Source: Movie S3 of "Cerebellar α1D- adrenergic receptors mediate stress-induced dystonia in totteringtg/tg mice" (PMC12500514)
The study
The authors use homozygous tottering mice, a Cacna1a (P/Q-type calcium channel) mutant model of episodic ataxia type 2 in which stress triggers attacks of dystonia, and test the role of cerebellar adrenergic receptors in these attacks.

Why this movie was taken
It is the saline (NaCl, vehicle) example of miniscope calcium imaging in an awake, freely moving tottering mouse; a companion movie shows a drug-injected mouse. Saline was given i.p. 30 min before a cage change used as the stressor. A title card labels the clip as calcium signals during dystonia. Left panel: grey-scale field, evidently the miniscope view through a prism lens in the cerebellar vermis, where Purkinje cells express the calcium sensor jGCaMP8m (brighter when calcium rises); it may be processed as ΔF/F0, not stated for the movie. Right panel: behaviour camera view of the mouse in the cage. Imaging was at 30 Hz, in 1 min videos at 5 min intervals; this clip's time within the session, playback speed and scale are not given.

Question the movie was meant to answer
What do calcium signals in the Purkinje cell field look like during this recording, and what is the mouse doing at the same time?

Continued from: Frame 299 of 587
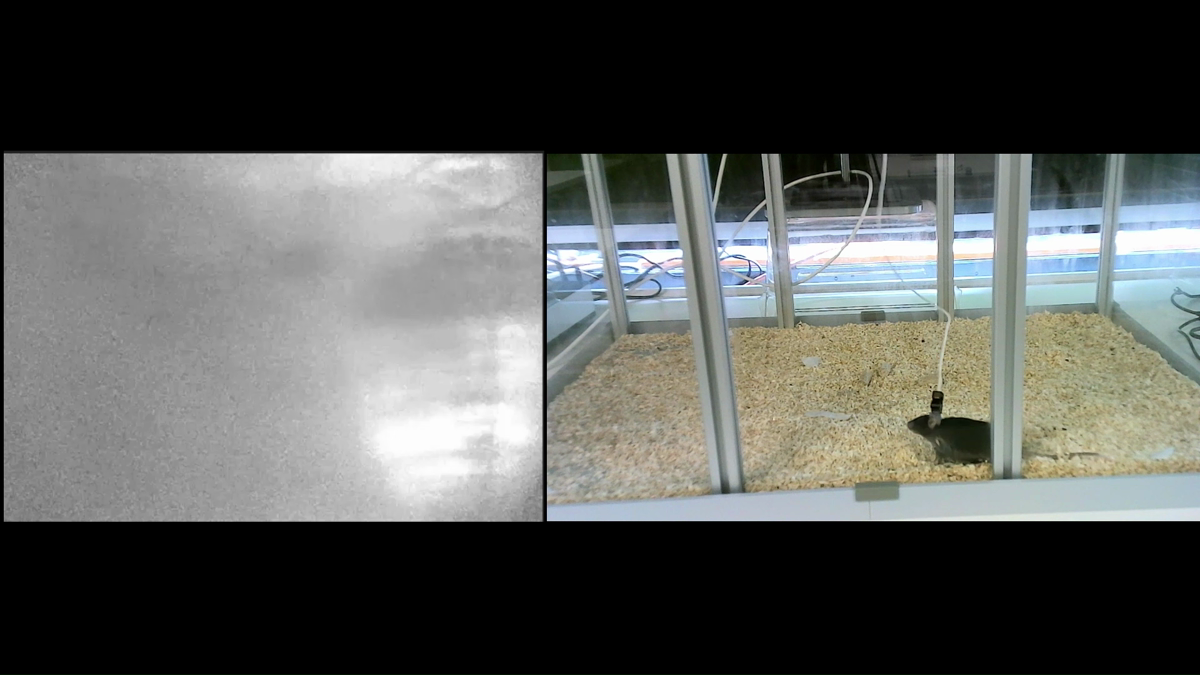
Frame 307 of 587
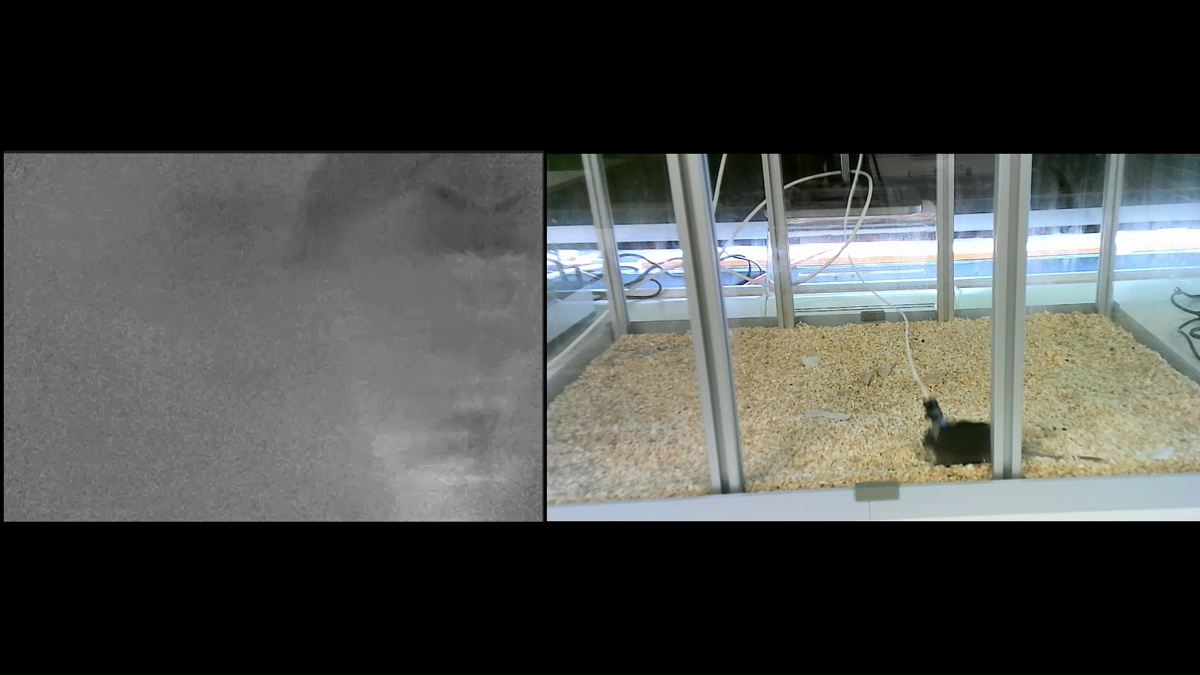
The Purkinje cells end their broad surge, but the lower zone stays active and other groups flash before the region approaches baseline. The lower jGCaMP8m signal falls by about half in the first frame and then holds a plateau for several frames. Clearance alone would keep falling, so some lower cells are probably still receiving input. Narrow, parallel bands in the upper to middle part brighten abruptly and largely fade within about two frames, and a lower-border patch brightens just after them. This fits brief, synchronous climbing fibre inputs to small groups, the upper ones again separate from the lower.

The mouse keeps its head raised through most of this, then quickly lowers or turns it, blurring the head, and ends hunched in place. As it moves, vessel-like lines and a sharply bounded trough emerge in the upper area, so tissue movement or a focus shift is the likelier cause of this trough, whatever explains the earlier lower one. The head movement follows the bands, but it could be voluntary or dystonic, and this order does not show cause. The hind foot is not visible now.

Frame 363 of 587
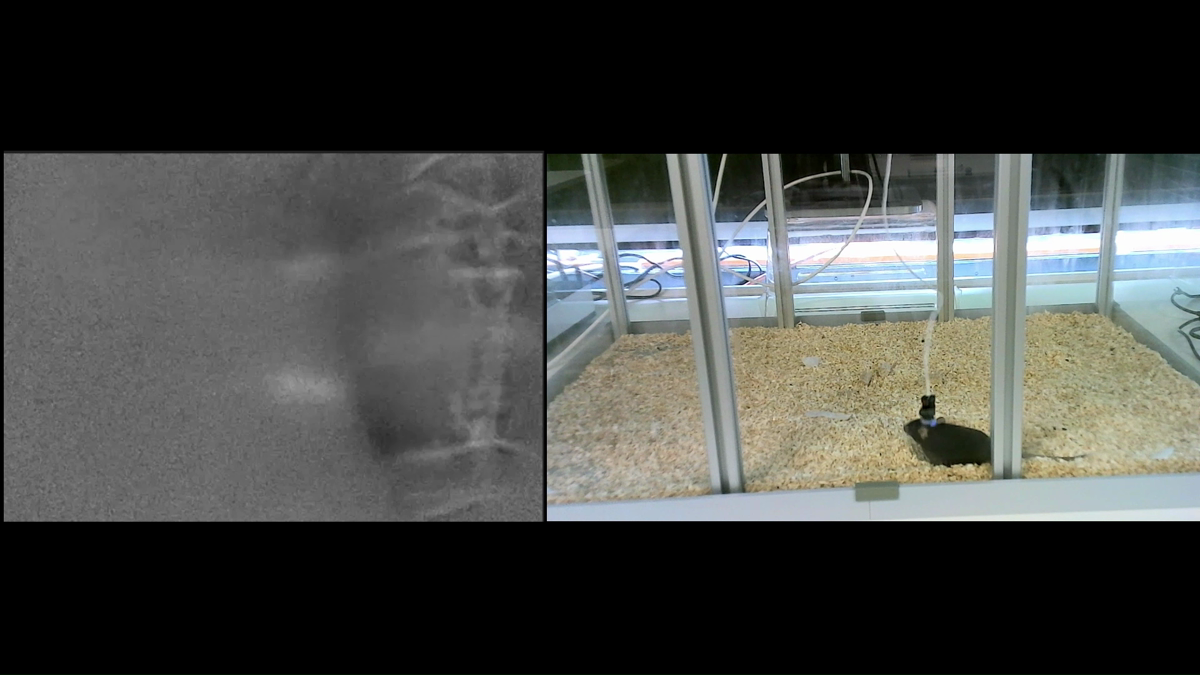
The mouse goes into its most marked posture so far: its back rises into a high arch with the head down, and a hind foot comes up against the flank and is held there for several frames. It then drops the foot, flattens its trunk and raises its head. A second lift of this kind, again without turning to groom, fits recurring dystonic contraction of trunk and hindlimb.

The Purkinje cells meanwhile give only smaller, local signals. Lower bands, a moderate upper-to-middle group and then a narrow lower band with an upper patch brighten in turn, as expected when climbing fibre input reaches a few dendrites or small groups. As the arch peaks and subsides, the active region falls below baseline and stays there. The strongest posture therefore occurs without a broad calcium surge in the imaged cells.

The trough carries a ladder of vessel-like lines, lighter than the tissue, in almost the same place as in earlier troughs. This argues against a large sideways shift, leaving lower cell signal or a focus change. Two patches just outside the region's usual border also brighten, but slowly, over tens of frames, and the upper one lies where the tissue was darker before. They resemble a drifting focus or tissue baseline more than dendritic spiking, although slow calcium cannot be excluded.

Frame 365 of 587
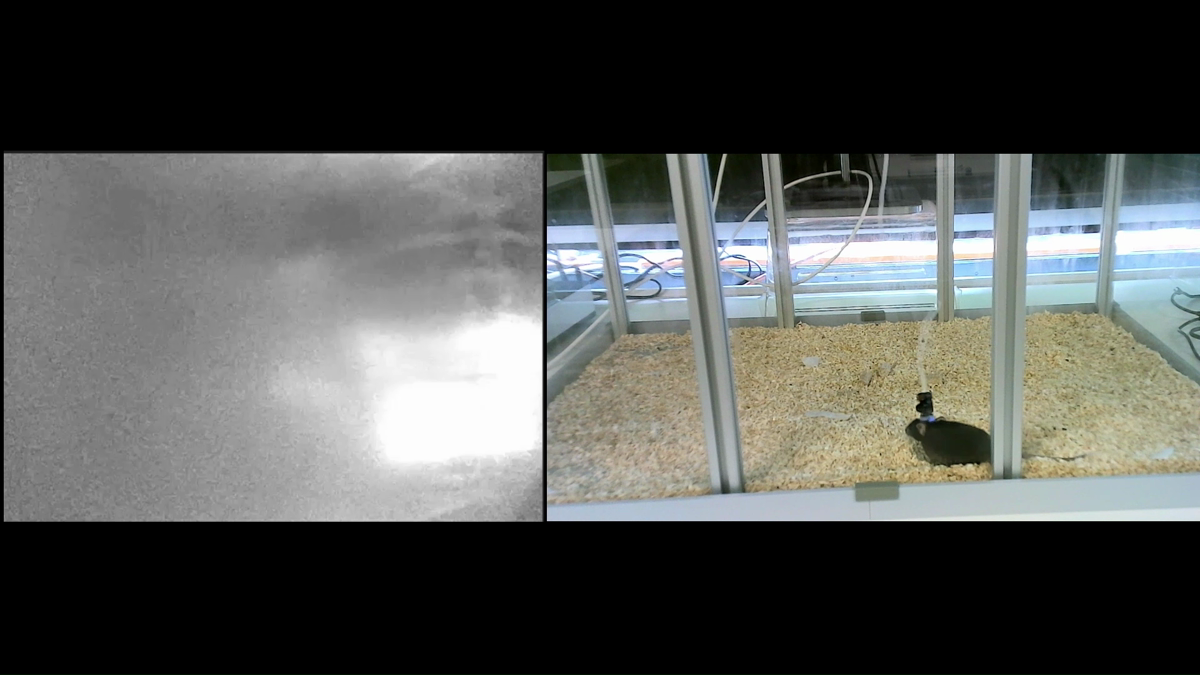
The Purkinje cells of the lower zone jump from their trough to saturation within one frame, and the middle zone above joins them, strongest at its outer end. Over the preceding frame the trough had only become slightly shallower. So abrupt and collective a rise fits a synchronous climbing fibre volley reaching neighbouring microzones together, after the small local signals just before. A thin, less bright strip still separates the two zones, while the upper zone rises much less.

The lower surge fills nearly the same footprint as the trough, ending along the former vessel-like line. This supports the idea that the most active cells look dark at rest in a baseline-subtracted image. Upper vessel-like lines hold their position, so a large tissue shift is unlikely to explain the surge. The two patches outside the border gain little beyond the wider glow, so this volley does not drive them.

The mouse stays low with a flat trunk, its head and miniscope tipping slightly as the surge appears. No hindlimb lift or arching accompanies it, so this surge is not a direct correlate of that posture, and the order of calcium and movement is unresolved.

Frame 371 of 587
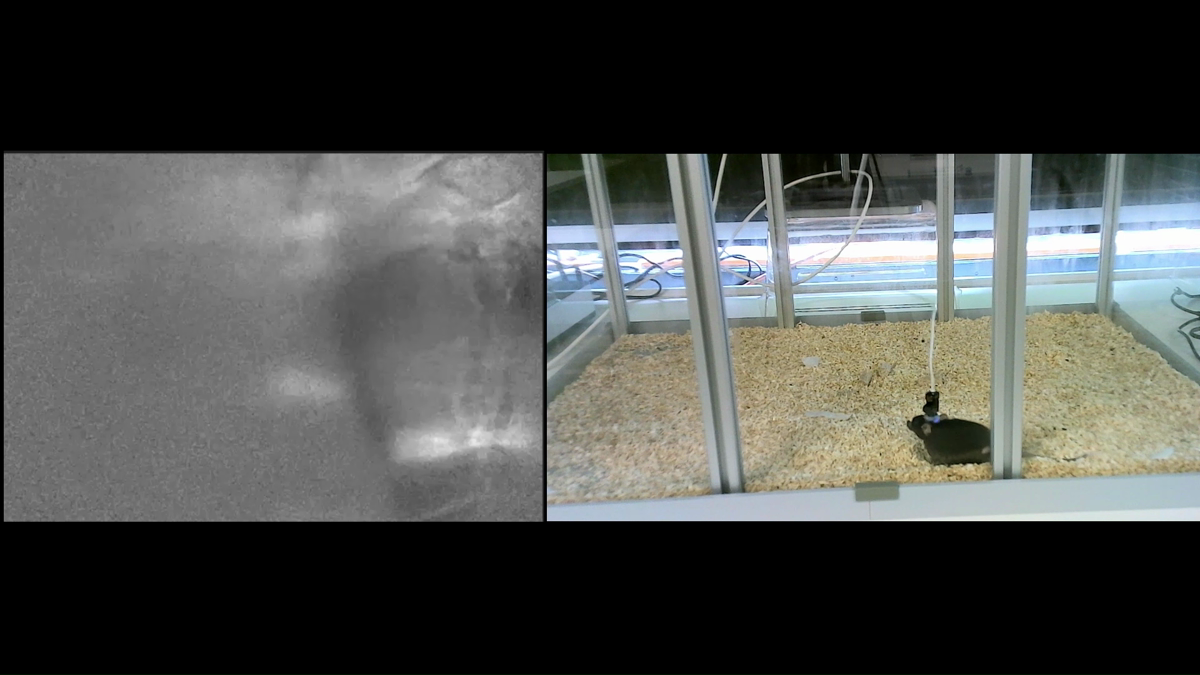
The Purkinje cells drop out of their joint surge within about two frames, and then only a narrow group at the lower border fires again strongly. The jGCaMP8m signal shrinks first to that lower band and the outer end of the middle zone, then to a thin residual line. After a brief lull the lower band abruptly re-saturates while the cells above rise only modestly, and it is fading by this frame. This fits a climbing fibre volley shared by both zones, followed by a smaller one reaching mainly the border dendrites, although residual calcium could help those cells saturate again.

The lower patch outside the border hardly changes through both surges, while the upper one weakens, so they do not vary as one structure. The steadiness of the lower patch fits a slow tissue or focus change better than spiking.

The darkest tissue is now the upper and middle area and the region's inner edge, not the lower zone. Baseline subtraction alone therefore explains the trough less well; residual lower calcium or a focus shift may contribute.

The mouse stays crouched and slightly turns or lifts its head at the end, with no clear dystonic contraction.

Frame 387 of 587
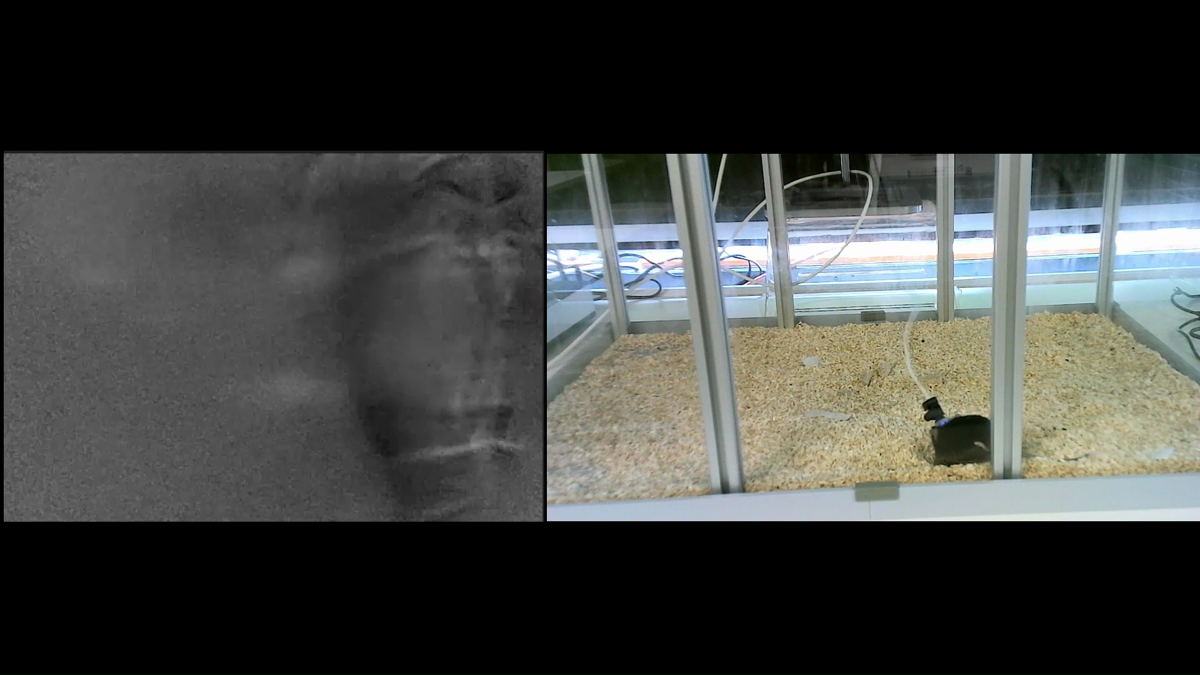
The Purkinje cells fire one more combined lower and middle surge, weaker than before, and then activity moves to the upper zone before the whole region falls below baseline. The lower border band fades, then brightens again together with the broad zone above it, and both are quiet within about three frames. Narrow parallel bands, probably single dendrites or small clusters, appear in the upper zone, and a broader upper group later brightens while the lower zone is dark. This again fits separate climbing fibre inputs, each recruiting part of the region.

A thin line at the lower border persists even in the final trough, with the same shape and place as in the previous one. The residual line I attributed to calcium earlier may therefore be partly a vessel edge. Vessel-like detail weakens as the mouse turns its head and then returns, so a focus shift probably contributes.

The mouse turns and lowers its head into a compact hunch, and a hind foot again comes up off the bedding onto its flank and stays there as the region darkens. This third lift makes a recurring dystonic hindlimb contraction more likely than a voluntary turn alone.

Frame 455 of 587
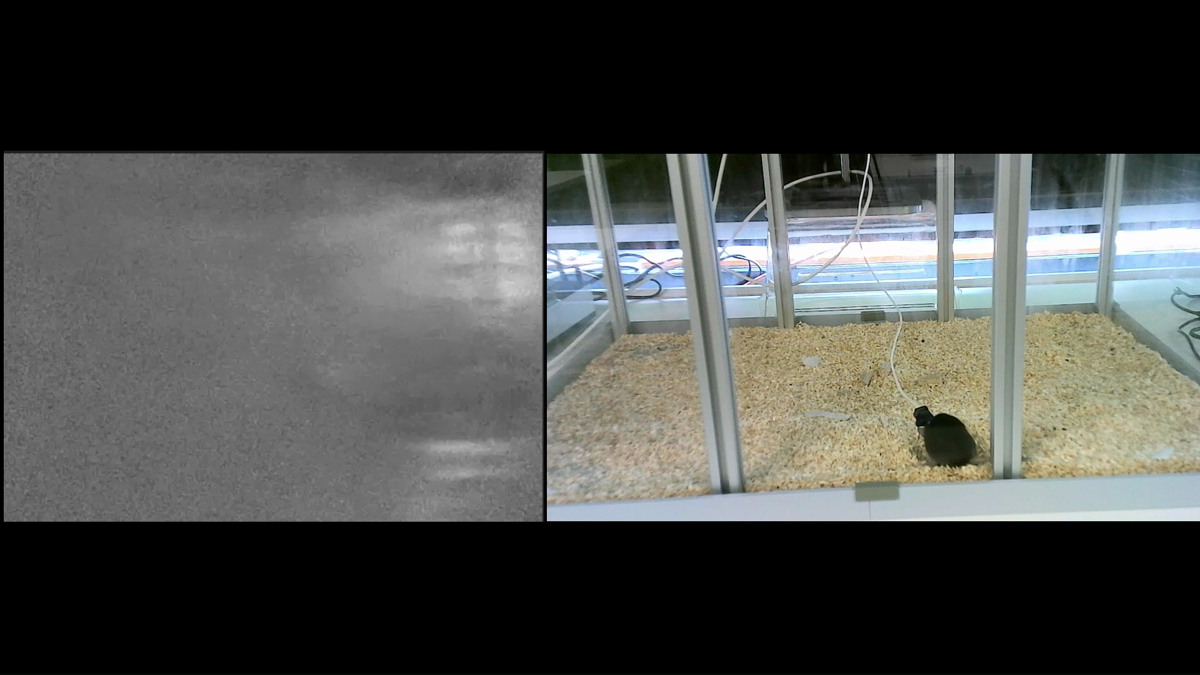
The mouse repeatedly lifts a hind foot to its flank and puts it down again: the foot is held up at first, lowered, raised twice more with the back arched, and raised once more before the trunk pivots around a nearly stationary head into a compact crouch. The repetition, with no turn of the head toward the foot, fits an ongoing dystonic attack of hindlimb and trunk.

The Purkinje cells of the upper zone and margin fire one strong surge early, spreading glow well outside the region, while the lower zone stays dark. The lower zone then sinks to its deepest trough so far. Upper groups brighten moderately on two later occasions, and the lower zone recovers to a moderate rise within a single frame. Finally several parallel upper-to-middle bands and two narrow lower ones are bright, with quiet tissue between. This fits climbing fibre input reaching selected microzones in turn, though simple spike bursts may add to it.

The foot lifts occur mostly while the lower zone is quiet, so they do not need a lower surge, but arching could also change focus and darken it. The patch outside the upper border brightens with the upper surge and otherwise fades slowly, which weakens my case for an independent group. The upper bands are broken along a shared crossing line, probably a vessel shadow over continuous dendrites.

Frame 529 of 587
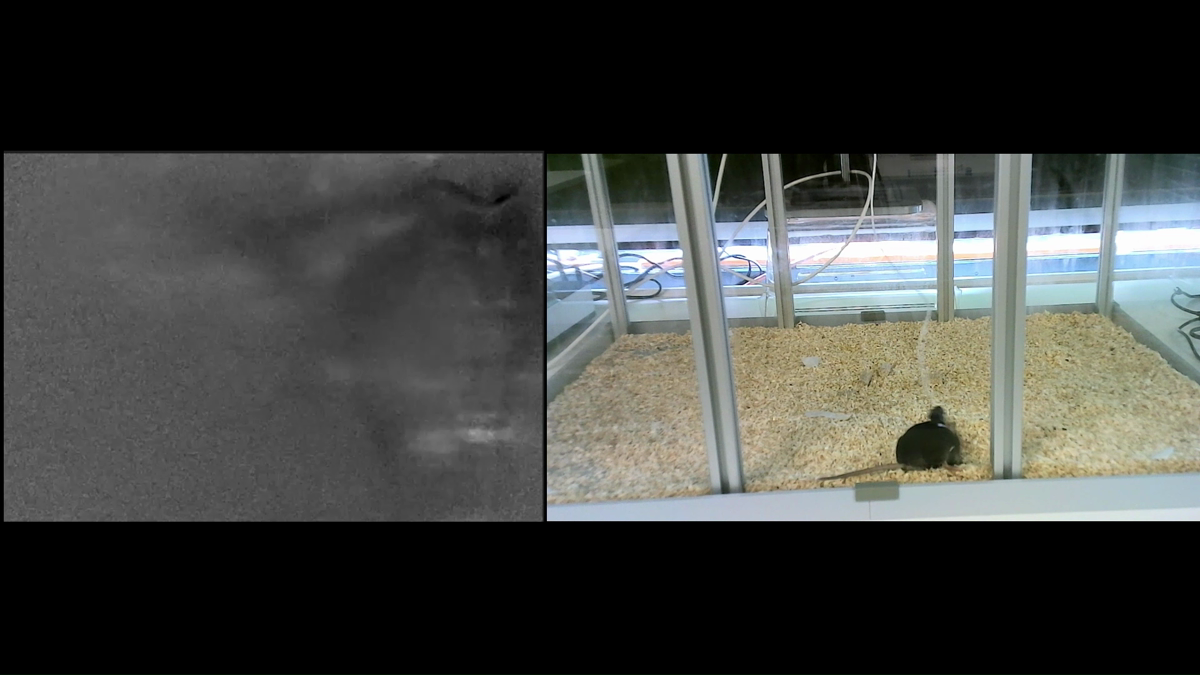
The Purkinje cells cycle from near-quiet through partial activity to a broad surge, ending with only a narrow lower-border group active. The upper and middle bands fade, then jGCaMP8m signal returns in the middle zone and lower border. After a deep trough it returns to the middle zone and then favours the upper margin, before the margin and the lower zones light up together across a quieter upper strip. A weaker joint rise and a bright lower-border flash follow. This repeats the earlier co-activation of separated groups, and fits climbing fibre inputs that sometimes coincide across microzones. The last lower band may be renewed input or slowly clearing calcium.

The deep trough, with curved edges and vessel-like detail, comes while the mouse holds nearly the same crouch. An overt posture change is therefore not needed for it, though small brain or focus shifts remain likely.

The mouse lifts a hind foot to its flank early on, then swings its trunk round rapidly, and the broad surge falls within that swing. It ends the turn hunched with its tail out and the hind foot on its other side raised high against the body, held there for about ten frames before coming down. A lift on this side too favours dystonic contraction. The surge and swing coincide once, and which leads is unresolved.

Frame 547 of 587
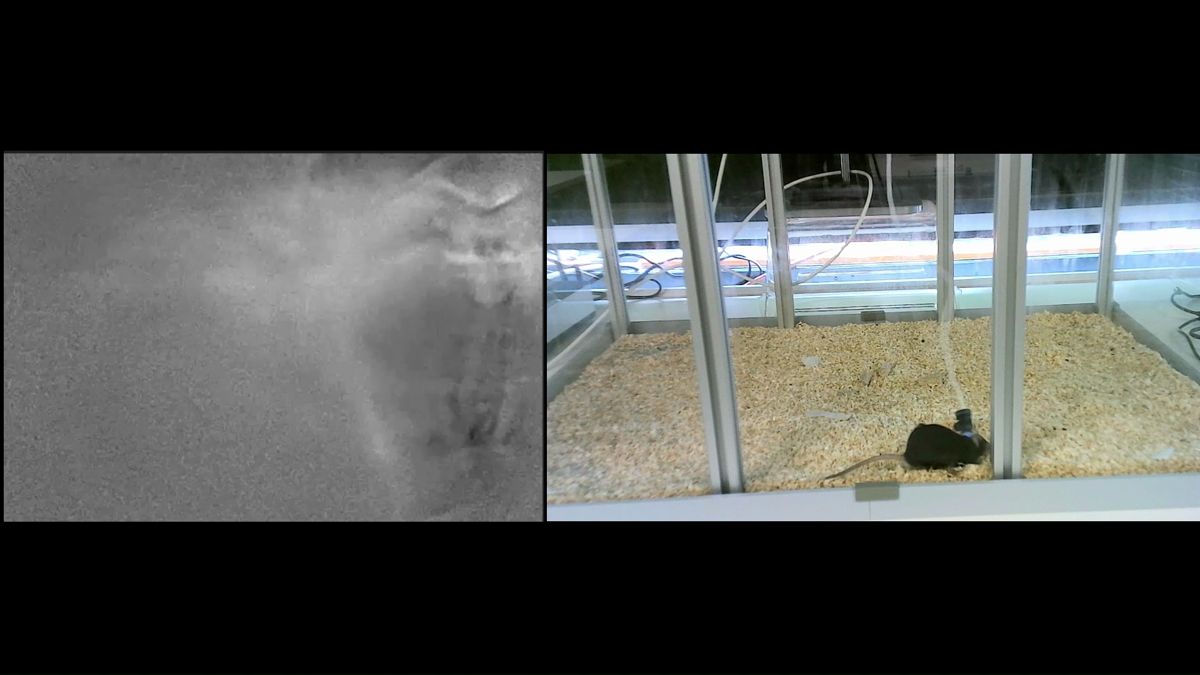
The Purkinje cells of the lower zone are recruited again, and activity then passes to the upper group. The lower-border band widens into a broad jGCaMP8m rise, so it more likely marked renewed input than slowly clearing calcium. A narrow upper band joins as the lower signal softens. Both give way to a trough, after which the upper band flashes alone. This again fits climbing fibre input to separate microzones that sometimes overlap.

The final brightening is different: tissue around the active region and the upper margin becomes bright, while the middle and lower zones stay comparatively dim. The vessel-like lines that looked light in the trough now look dark, in almost exactly the same places. A sideways shift would have moved them, so a change of focus, or a real rise in surrounding, out-of-focus cells over fixed vessel shadows, explains this better than movement across the field or scattered light from the visible cells.

The mouse turns from its hunch to a side-on, more extended posture with its head raised, then stays in place. No hind foot is lifted now, and the turn itself could be voluntary.

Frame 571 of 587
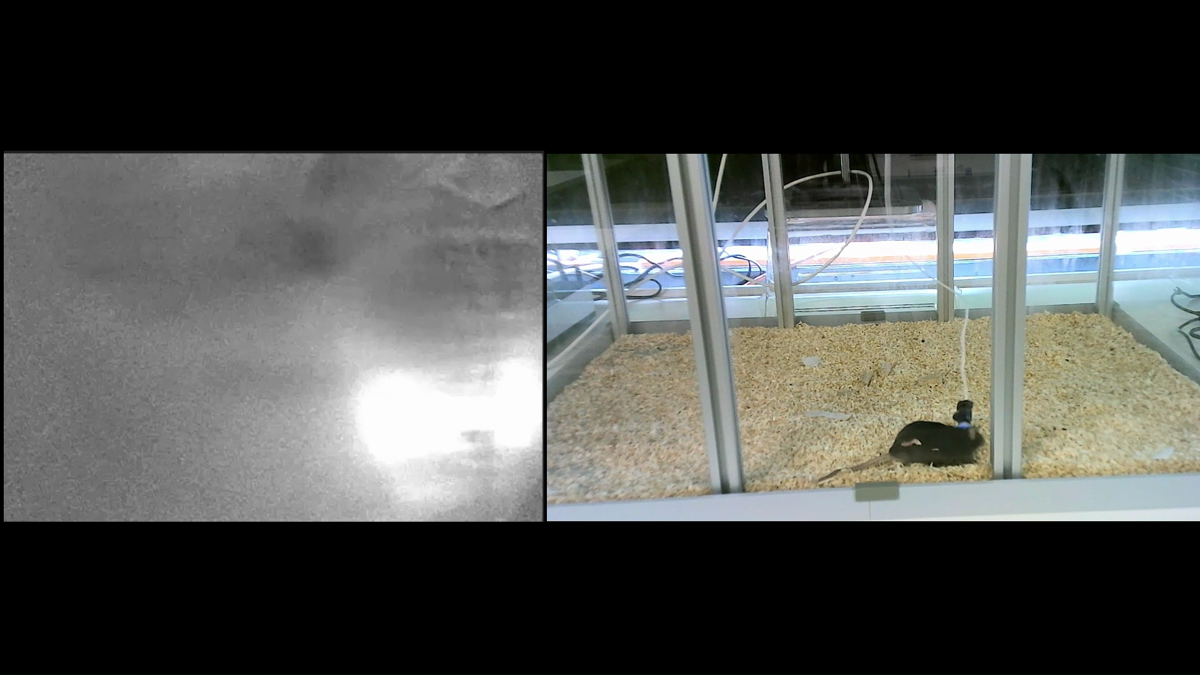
The Purkinje cells outside the quiet middle zone pass through a rise and fall, and the lower zone then fires as a single broad block. jGCaMP8m signal is first strong in the upper zone and margin, then at the lower zone's inner edge, then at the margin alone, before fading towards grey. Because the curved boundary and vessel-like lines hold roughly the same place, real activity in out-of-focus cells probably contributed to this glow.

The lower zone next climbs in two steps: from a dark strip to a moderate level held for about three frames, then to near saturation in one more frame, while the middle and upper zones stay low. Two steps suggest successive climbing fibre volleys confined to one microzone, the second recruiting more cells or adding to calcium not yet cleared. A small dark spot survives inside the surge where one lay before, probably a vessel shadow.

The mouse stays side-on with its head up and lengthens its trunk. It lifts a hind foot off the bedding, and the pink foot is then held high on the flank for several frames before and through the surge, with the head facing forward. Such a held lift is unlike a scratching stroke and fits a dystonic hindlimb contraction, this time overlapping a broad surge.

